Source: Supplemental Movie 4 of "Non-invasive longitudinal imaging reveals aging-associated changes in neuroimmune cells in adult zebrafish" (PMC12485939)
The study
The authors built a 3D-printable chamber that holds an intubated, tricaine-anaesthetised adult zebrafish upright, so its brain can be filmed through intact skin and skull, and used it to study neuroimmune cells in fish of different ages.

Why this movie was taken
It shows live cells in an aged fish. The B and C labels match a figure of a 19-month-old fish, so this is most likely a region of its telencephalon; the supplied caption describes top and bottom panels (telencephalon, optic tectum), which does not fit this layout. The fish is a pigmentless Casper transgenic. Left: one channel in grey, apparently mpeg1:eGFP. Right: merge, with mpeg1:eGFP (phagocytic neuroimmune cells) in green and kdrl:mCherry (vasculature) in magenta. B and C mark cells of interest. The clock runs from 00:00 to 13:10 (min:s), 20 frames, about 42 s apart. No scale bar is visible.

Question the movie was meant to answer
What, if anything, do the shapes, positions and contacts of the labelled cells, including those at B and C, do over about 13 minutes?

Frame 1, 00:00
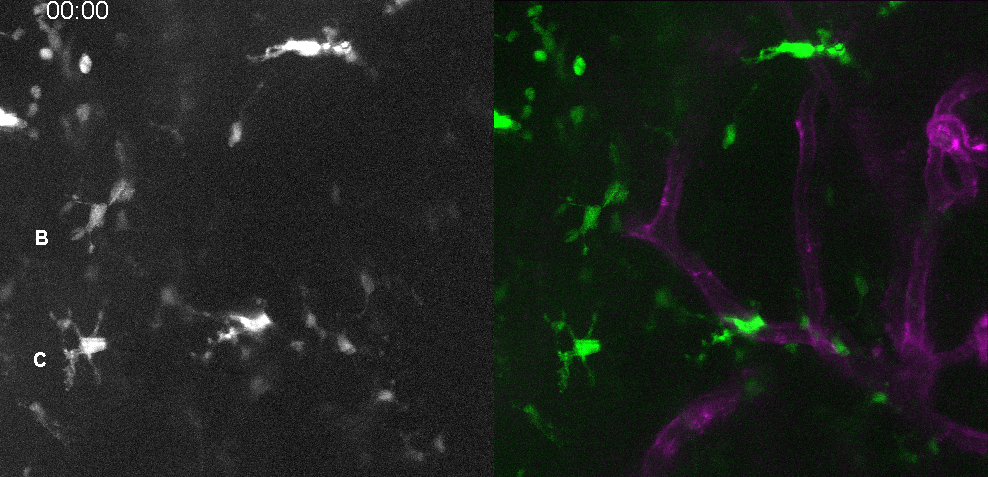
The phagocytes of an aged fish's brain, probably in the telencephalon, are being filmed among its blood vessels. mpeg1:eGFP labels mainly microglia and other macrophages, though in adult zebrafish it can also mark some B cells, so labelling alone does not fix identity. kdrl:mCherry outlines the endothelium, whose paired bright walls around darker lumens show branching, apparently intact vessels. In other work, microglia keep their bodies fairly still while actin-driven processes extend and retract over minutes, sampling neurons, vessels and debris; amoeboid cells can migrate. The movie will test how much of this motility persists here.

At the start, the population is mixed. The cell at C has a bright, compact body with several short, knobbly branches, as expected of a surveying or mildly reactive microglia. The dimmer cell at B sends thin processes ending in swellings, and one reaches a neighbouring labelled body; this could be a contact, a process of the same cell, or overlap in depth. The swellings may be phagocytic endings, but no cargo is labelled. One bright cell lies along a vessel with branches pointing away, suggesting a perivascular position, while small rounded cells without visible branches cluster apart from the labelled vessels. Shape alone cannot yet reveal activation or movement.

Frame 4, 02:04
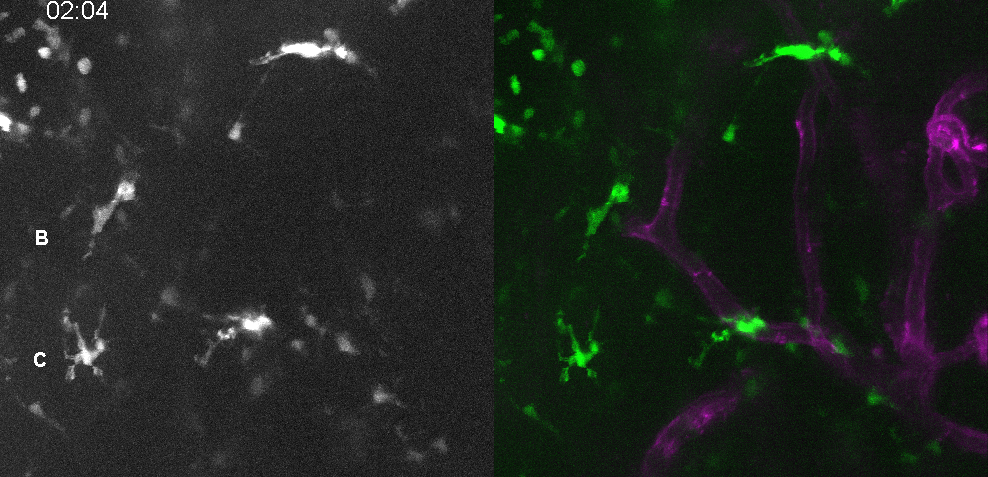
The aged fish's phagocytes remodel within two minutes. The kdrl:mCherry signal is one still image repeated in every frame, so it maps the vessels but cannot show whether they move. A faint labelled body between C and the perivascular cell stays in place, which argues against sideways drift as the cause. At C, the blocky body becomes slender as its upper processes become more distinct and the lower ones rearrange into short, swollen endings. Its bright mass also settles about half a body length toward the lower branches. Cytoplasm is probably shifting into the branches as actin remodels, which fits surveillance better than migration, although a change in depth could exaggerate the thinning.

The cell at B loses its visible side branches and lengthens toward its neighbour. Their thin link beads, then becomes a broad bridge as the neighbouring body brightens. This makes chance overlap less likely, but one two-lobed cell and two cells in contact both remain possible. The perivascular cell keeps its body where the vessel was mapped while its outward branch extends, then curls into bright loops along its inner half; these might be engulfing something, but no cargo is labelled. Among the small rounded cells, several have changed shape or position, suggesting some are motile.

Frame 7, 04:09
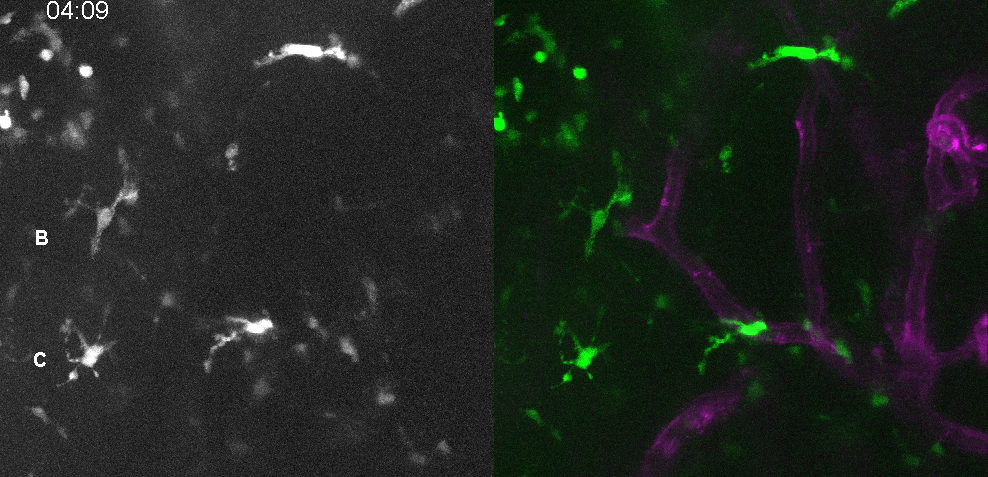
The cell at B rebuilds the side arm it had lost, so its earlier simplification was a temporary phase of remodelling. Within about 40 seconds a new branch pushes out from the body, and by 03:28 it is forked and reaches a faint labelled patch that was already there, perhaps another cell's process or its own tip at another depth. The branch then thins while the lower process thickens. The link to the neighbouring lobe persists, even as that lobe dims and spreads, which favours a stable connection but not one cell over two.

C reverses its slimming: its body rounds up as the upper branches fade, while one lower branch keeps a bulbous tip. The perivascular cell's curled loops open into a knobbly branch ending in a bulb, weakening the engulfment idea. Below the elongated cell near the top, the tethered body starts to travel. It stayed put until 02:46, then moves more than one body diameter away from the elongated cell by 04:09, while its thread fades to a remnant and the body becomes beaded. This is real movement, because its neighbours hold their places, and the thread is probably a trailing process or tether being drawn out.

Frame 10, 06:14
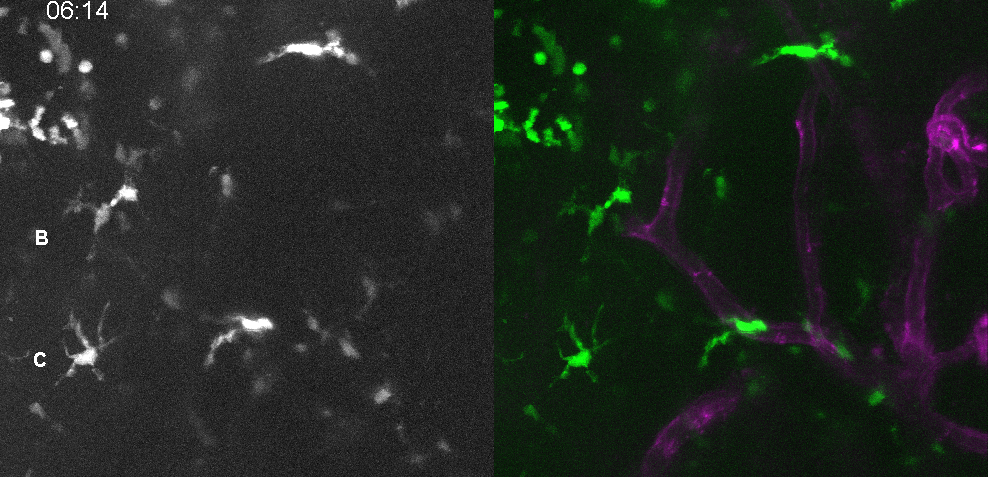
The tethered body keeps migrating while the branched phagocytes cycle between retraction and regrowth. It covers about two more of its own diameters in these two minutes, away from the elongated cell. At 04:51 it again trails a long thread, which is shorter and beaded at 05:32 and gone by 06:14, so the thread is probably a retracting rear process rather than a fixed anchor; a change in depth could hide part of it.

At C, the upper branches faded earlier but by 05:32 have become long, slender processes. Its bulbous lower tip slims by 04:51 as a fine process reaches out beyond it, then swells modestly again by 06:14. The cell body barely moves, so C still looks like a surveying microglia that probably redistributes actin and membrane among its branches.

At B, the lower process shortens, then reappears thin by 06:14, while the side arm persists and rearranges its tip. The neighbouring lobe brightens and compacts, and a bright bead sits in the persistent bridge: cytoplasm or cargo in transit, or a local swelling. The lobe also puts out a short spur toward the nearby vessel at 05:32, with a faint thread by 06:14. In the rounded-cell cluster, several bright cells now look elongated or bent, consistent with amoeboid crawling, while two rounded neighbours stay put. The perivascular cell stays anchored as its outward branches consolidate.

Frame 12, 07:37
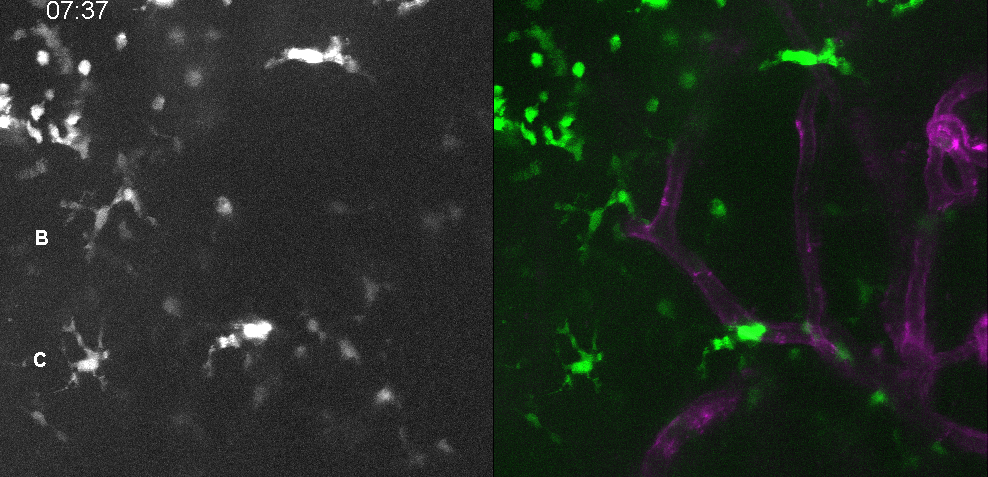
The lobe joined to the cell at B extends its spur into a process toward the nearby vessel. It is a short arm at 06:56, and by 07:37 its tip overlaps the position of the kdrl:mCherry-labelled fork. This is probably actin-driven probing, although overlap in depth could mimic contact and the vessel image is a still. All the phagocytes also sit slightly displaced together at 07:37, so the last step of the approach is partly shared motion. As the arm grows, the lobe loses its bright, compact shape, so it may be supplying cytoplasm. The bead is lost from the bridge by 06:56, leaving a thinner but persistent link; whether it moved or dispersed is unresolved. B's lower process lengthens again, then looks shorter and broader, while its side arm keeps branching.

C's long upper-right process shortens as a knobbly branch forms beside the body, and the opposite branch ends in a spread tip. Local extension and retraction thus continue around a nearly stationary body. The perivascular cell's body thickens while its outward branch becomes clumped, probably drawing material inward. The migrating, formerly tethered cell travels about one more diameter and rounds up beyond the fork, with no thread visible. In the rounded-cell cluster, bent cells become compact by 06:56, but one is drawn out again at 07:37, so shape cycling continues there too.

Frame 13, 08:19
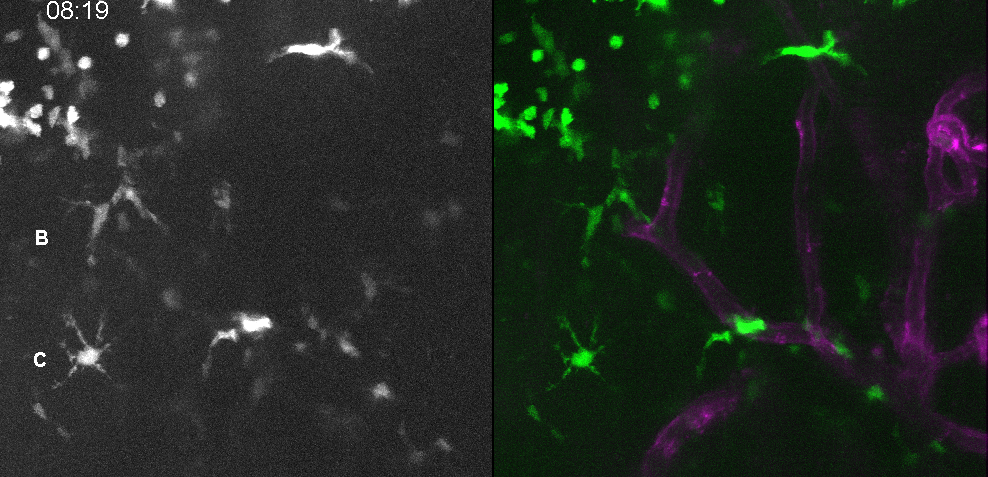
The phagocytes shift toward slender, extended branches within about 40 seconds. C changes most clearly: its blocky body rounds up and fine processes now radiate around it, a more ramified, surveillance-like shape built without migration. Actin-driven extension probably spreads its sampling in several directions, though a small depth shift could reveal existing branches.

The lobe joined to B strengthens its approach to the vessel, as its arm becomes a straighter, continuous process ending at the mapped inner wall of the fork. The arm still reaches there after the phagocytes' shared displacement at 07:37 has reversed, so its extension is real, but a still vessel image without depth cannot prove contact. B's side arm loses its knobbly branches and thins to a filament, while its lower process lengthens again, ending in a bulb on a faint stalk. The bridge between B and the lobe narrows near B.

The perivascular cell's clumped branch draws out into a smooth, curved process, so its inward retraction was temporary. Beyond the fork, the migrating cell pauses and becomes ragged with a dim centre, through reshaping, vacuolation or a depth change. It now lies about four and a half diameters from where it began, the clearest migration so far among cells that can be followed individually.

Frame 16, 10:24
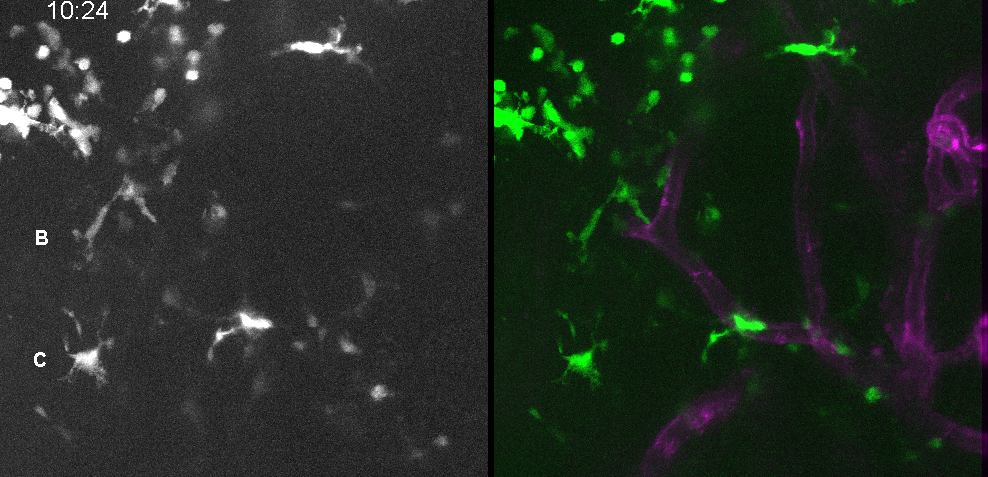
The cell at B now moves its protrusive activity from its side to its far end, while its partner lobe keeps an arm at the vessel. B's side arm thickens into a stubby, lumpy branch by 09:00 and is almost gone by 09:42, as the body stretches into a slender rod; by 10:24 the lower end splits into small swollen tips. Membrane and actin are probably being reused there. The bridge persists. The lobe's process spreads its tip across the mapped fork at 09:00 and then draws back to the fork's edge by 10:24. This fits repeated probing rather than a fixed attachment, though overlap in depth remains possible. A labelled body also brightens beside the fork's upper arm, by arrival or a depth shift.

C gives up its evenly radiating form: its body broadens and short, fine processes fan out below, while its upper branches shorten or thicken. In the rounded-cell cluster, an arm from the brightest mass forms small open loops at its end, and a nearby cell elongates, consistent with ruffling and crawling. Other rounded cells brighten to saturation without moving sideways, which a change in depth explains better than crawling across the plane. The migrating cell beyond the fork regains a bright centre and moves at about half its earlier pace, so its hollowing was temporary.

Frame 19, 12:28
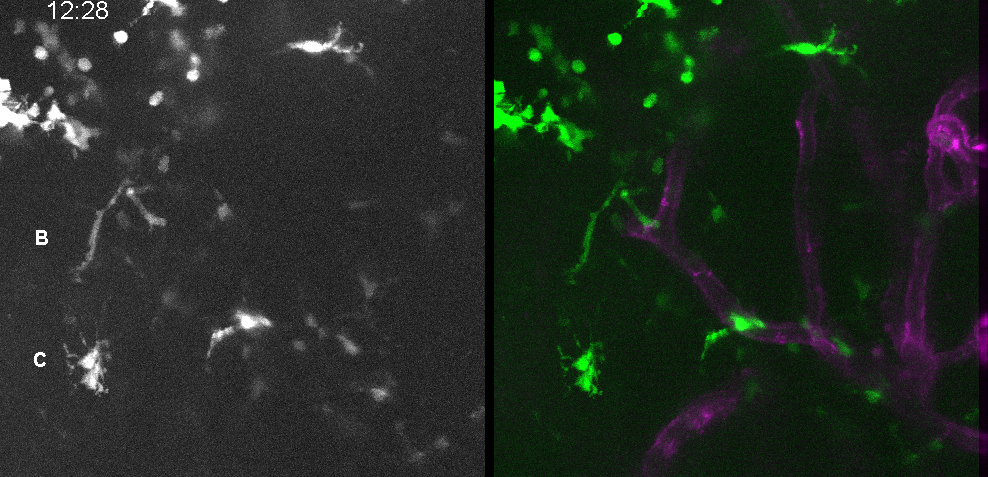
The cell at B and its partner lobe spend their bulk on processes. B's rod-like body widens into a ragged lower end at 11:05, then draws out by 12:28 into a long, thin strand with little body left. Their bridge thins almost to nothing at 11:05, then recovers and carries a bead at 12:28, so a near gap need not mean separation. The lobe shrinks to a bright bead, while its arm again overlaps the mapped vessel fork and thickens into a knobbly ending there. A second, shorter branch grows from the lobe at 11:05 toward the labelled body near the fork's upper arm. This probably reflects cytoplasm moving into the arms on renewed actin growth. A lobe reduced to a bead at the junction now looks more like a branch node of one cell than a separate cell body, though two cells remain possible.

C loses most of its long upper processes and, between 11:47 and 12:28, gains a second bright lobe below its body, with a fringe of short, fine processes. Its upper part stays in place. This could be polarised reshaping, or material moving into the imaged depth, rather than clear migration. The cell that migrated compacts, then appears with a thin process. The perivascular cell stays anchored as its branch thickens and slims again.

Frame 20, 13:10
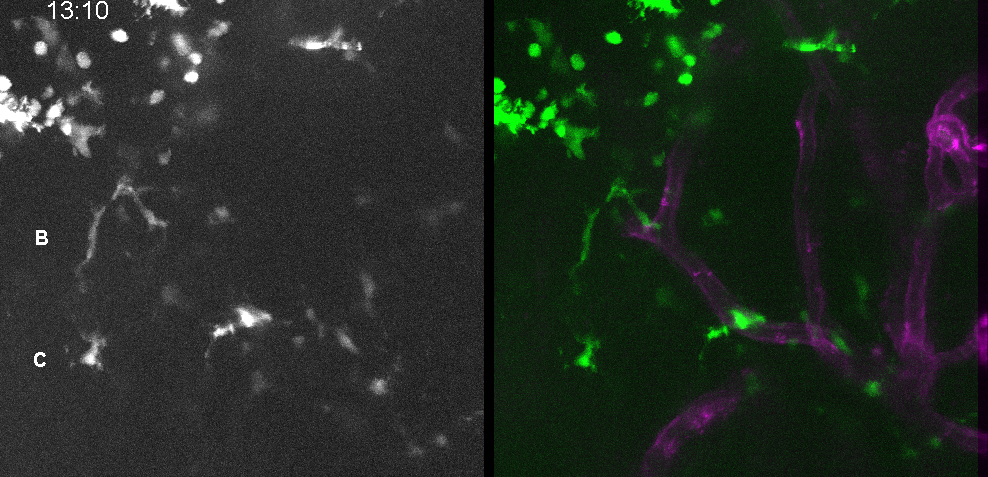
The downward spread at C disappears in about 40 seconds. The lower lobe and most of the fine fringe are gone, leaving a compact body with a few stubby branches where its upper part already lay, so the spread did not become migration. Rapid actin-driven retraction is possible, but C's mpeg1:eGFP signal also falls by about half, the faint cell beyond it has faded away, and the elongated cell near the top dims. A shift or tilt in depth therefore probably hides part of C. The vessels cannot settle this, because their image is a still.

At B, the strand's lower end fades to a faint, swollen tip, and its link to the junction narrows to a near gap. A similar thinning at 11:05 was followed by recovery, so a process too thin to detect is as plausible as separation, and one cell or two remains unresolved. The junction's bead opens into an angular node with short arms, while the arm still overlaps the mapped vessel fork, favouring repeated or sustained association.

The perivascular cell stays anchored as its branch clumps again. Over 13 minutes, these aged phagocytes retain rapid process motility around largely stationary positions, while one small cell migrated past its neighbours and then slowed beyond the fork. The movie does not show what they sample or whether age alters the pace.

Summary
Phagocytes of this aged fish's brain, probably microglia and other macrophages, constantly rebuild their processes while most larger branched cells stay in place. The kdrl:mCherry vessels are one still image repeated throughout, a map that cannot show vessel movement. Actin-driven extension and retraction is the likely mechanism; actin itself is not labelled. C rounds up by 04:09, regrows long processes by 05:32, radiates fine ones at 08:19, spreads downward at 12:28 and is compact again at 13:10. B loses its side branches by 02:04, rebuilds an arm by 03:28, loses it around 09:42 and becomes a thin strand by 12:28. The lobe joined to B sprouts a spur at 05:32 that becomes an arm by 06:56 and overlaps the nearby vessel fork from 07:37, only marginally at 10:24, to the end. The perivascular cell keeps its body at its vessel position while its branch repeatedly extends and clumps. One small cell with a trailing thread stays put until 02:46, then migrates about four and a half of its own diameters by 08:19 and slows beyond the fork. Small rounded cells form a further population: some bend and shift as if crawling, and many more are visible late than at the start.

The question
The movie answers this partly. Shape change is clear: 00:00, 04:09, 07:37, 10:24 and 13:10 show B and C in different forms, with reversals within minutes. Neither migrates clearly; C's downward spread is seen only at 12:28, although B's body becomes hard to define. Position does change for the small threaded cell, which travels while its neighbours hold their places. Contacts are less certain. The perivascular cell stays on its vessel's mapped position and the lobe's arm returns repeatedly to the fork, but overlap in depth remains possible. B's link to the lobe narrows to a near gap at 13:10, as it nearly did at 11:05 before recovering, leaving one cell or two unresolved. The phagocytes also shift together slightly between frames, and fading of cells near C and near the top makes a late shift or tilt in depth likely.

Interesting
1. The rounded cells become more numerous and brighter between 00:00 and 10:24, their bright area growing more than threefold. This could be local recruitment. Confidence is low, because at least one cell brightens in place while the elongated cell near the top dims, which favours a depth or tilt shift for part of it. Tracking in time-lapse volumes would test it, with microglial and B-cell markers identifying the cells.

2. The lobe's arm remains directed at the fork for over five minutes, its tip spreading, withdrawing and thickening, while B's other branches come and go. The vessel may stabilise the process. Confidence is moderate for persistence, low for contact. Vessel images at every time point, in thin optical sections with sparse membrane labelling, could show contact; vessel ablation could test dependence.

3. Growth at one site often accompanies loss at another, as when the lobe shrinks while its arm thickens. A limited pool of membrane or actin may be shared. Confidence is low to moderate; volume measurements with an F-actin reporter would separate redistribution from depth change.

